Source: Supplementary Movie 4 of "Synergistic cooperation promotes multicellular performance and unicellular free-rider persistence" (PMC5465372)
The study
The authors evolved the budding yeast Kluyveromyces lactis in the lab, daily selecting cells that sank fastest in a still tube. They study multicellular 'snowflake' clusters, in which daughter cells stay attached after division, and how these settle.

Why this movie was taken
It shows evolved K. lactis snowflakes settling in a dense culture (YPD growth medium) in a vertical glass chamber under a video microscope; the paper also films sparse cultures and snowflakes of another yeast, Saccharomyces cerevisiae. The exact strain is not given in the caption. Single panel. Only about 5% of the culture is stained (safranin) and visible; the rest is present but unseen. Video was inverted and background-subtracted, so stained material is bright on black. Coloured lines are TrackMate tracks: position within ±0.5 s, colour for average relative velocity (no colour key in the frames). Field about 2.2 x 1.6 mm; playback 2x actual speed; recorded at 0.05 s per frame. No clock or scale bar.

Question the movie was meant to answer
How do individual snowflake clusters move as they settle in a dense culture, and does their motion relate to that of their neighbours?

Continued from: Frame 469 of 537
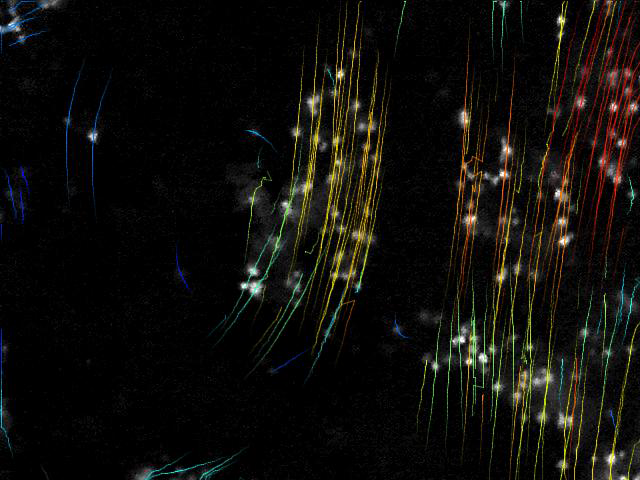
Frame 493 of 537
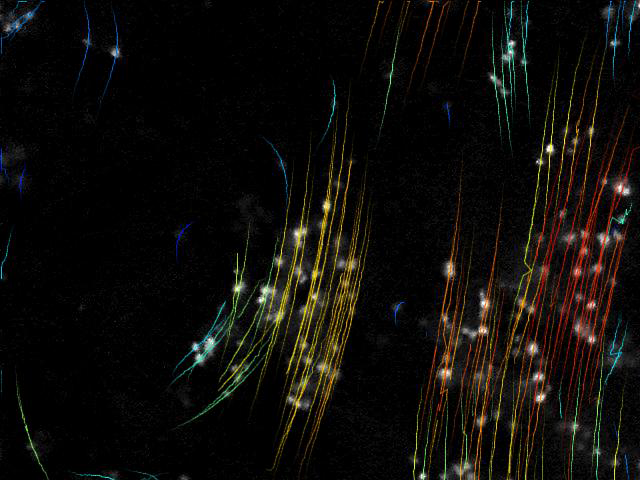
The centre stream now splits at its front: its fast lane overtakes the bright left-hand snowflake clusters, going from roughly level to about 0.2 mm ahead. The lane holds about 0.30 mm/s, while those left clusters slow from 0.19 to about 0.16 and move outward almost as fast as they sink, probably pushed aside by displaced medium.

On the right, the whole stream speeds up: the front's middle reaches about 0.33 mm/s, its left edge only 0.26. Followers reach 0.35 and still gain slightly on it. A chain of clusters among them keeps its shape over half a millimetre of fall, as do its neighbours, so the followers are probably a bonded floc riding in the coupled flow.

Outside clusters trace the circulation. One behind the centre stream's left flank, previously sliding toward it, turns downward into the wake. Between the streams, the cluster that had begun turning now rises at about 0.05 mm/s and bends toward the right stream. The two left climbers ease to about 0.15-0.17 mm/s upward as they curve inward.

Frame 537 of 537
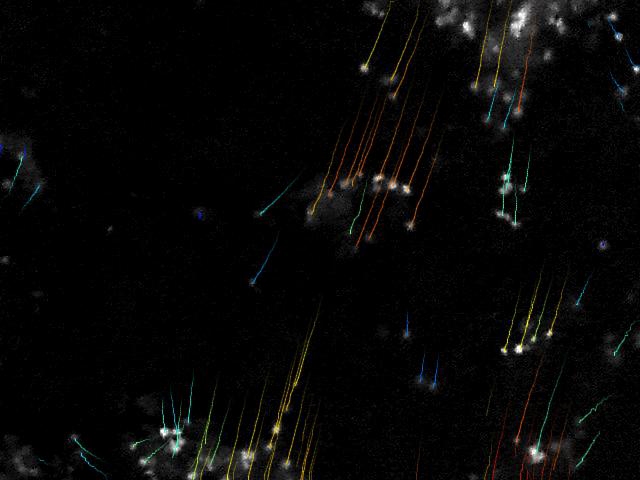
As both streams leave below, fading flow returns nearby snowflake clusters to ordinary descent. Between the streams, the cluster that had been rising stalls, reverses and sinks at about 0.08 mm/s. On the right, a row of four bright followers slows from roughly 0.30 to 0.19 mm/s while staying together, as the crowd ahead pulls away.

The centre stream's fast lane eases to about 0.27 mm/s. On its left, a trio once pushed outward now sinks almost vertically at about 0.15 and rotates by some 75 degrees in 2 s, left side up and right side down. Shear between sinking plume and rising return flow would turn it that way; because its three spacings stay the same through the turn, it is probably bonded.

New crowds are already arriving. One falls at about 0.33 mm/s and slants toward the centre wake, and a cluster ahead of it is pushed aside as it sinks. Another, brighter and denser, also at about 0.33, gains on a coherent group sinking at only 0.14. The cycle continues to the end: clusters' motion depends strongly on their neighbours, most likely through shared fluid and adhesion together.

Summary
Snowflake clusters sink because they are probably denser than the medium, and yeast cannot swim. In this dense culture they rarely sank alone. Throughout about 31 s (times and speeds allow for recorded frames missing from the movie, and assume 0.05 s per recorded frame), crowds formed plumes falling at about 0.2-0.4 mm/s, with different speeds in different parts. The first reached the bottom of the field by 4.9 s as a second entered. A third appeared by 12.7 s as two parts sliding past each other at steady speeds, 0.26 and 0.19 mm/s; others followed until the end, and the last right-hand stream truly sped up (its front's middle from 0.24 to 0.33 mm/s, 26-28 s).

Each plume probably drags medium down, pushes it aside at the front and draws it in behind. Clusters ahead veered sideways (3-7 s), others slid into wakes (15-16 s), and some rose beside plumes at about 0.13 mm/s (17.5 s) to 0.26 mm/s (27 s). Followers often gained on fronts, probably in fluid already sinking, although the second plume's rear instead fell behind. As plumes left, a riser reversed and sank (28-31 s). Unstained neighbours presumably supply much of the driving weight.

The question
The movie answers clearly that motion relates to neighbours: clusters in crowds descend on nearly parallel paths, while nearby clusters slide, stall or rise. Frame 127 shows fast descent beside slow rise within 0.2 mm. Frame 237 shows one coherent plume with a cluster swept aside ahead of it, and frame 317 a lone riser between plumes. One cluster's reversal (frames 493-537) shows that speed follows surroundings. In the study's S. cerevisiae dense-culture movie, by contrast, tracked clusters all descended and none rose or ran sideways.

It answers the mechanism partly. Opposite motion outside plumes and speed differences between their parts point to shared fluid flow. Yet several groups 0.2-0.5 mm across moved almost rigidly, so bonded flocs probably ride within that flow; K. lactis snowflakes are known to flocculate (PMC13630254). Cluster size, depth and 95% of the culture are unseen, and no sparse control appears here.

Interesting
First, plumes may carry small or slow clusters down with large ones, and return flow lifts others. Selection for fast sinking could then act partly on company rather than individual size. In other work, K. lactis single cells settled with snowflakes more at high density, which was attributed to attachment (PMC13630254). The flow is well supported here; the evolutionary effect is speculative. Test: settle differently labelled large and small strains, mixed and separately, at several densities, and compare which reach the bottom.

Second, some groups kept their arrangement, such as the second plume's arc (frames 159-193) and the third plume's haze (frames 250-283). The upper-centre group (frames 299-350) and a trio (frames 506-537) also turned without changing their spacing, which a shear flow alone would not easily do. Adhesion is the likelier reading, though not proven. Test: add galactose, which the study used to make K. lactis less flocculent, in otherwise identical medium, and image in three dimensions.

Third, plumes kept arriving and followers often closed on fronts, suggesting that uneven crowding repeatedly seeds streams that may merge. Recurrence is clear; merging was not seen. Test: stain all clusters, use a taller field, and vary density and chamber thickness, which would also expose wall or convection effects.

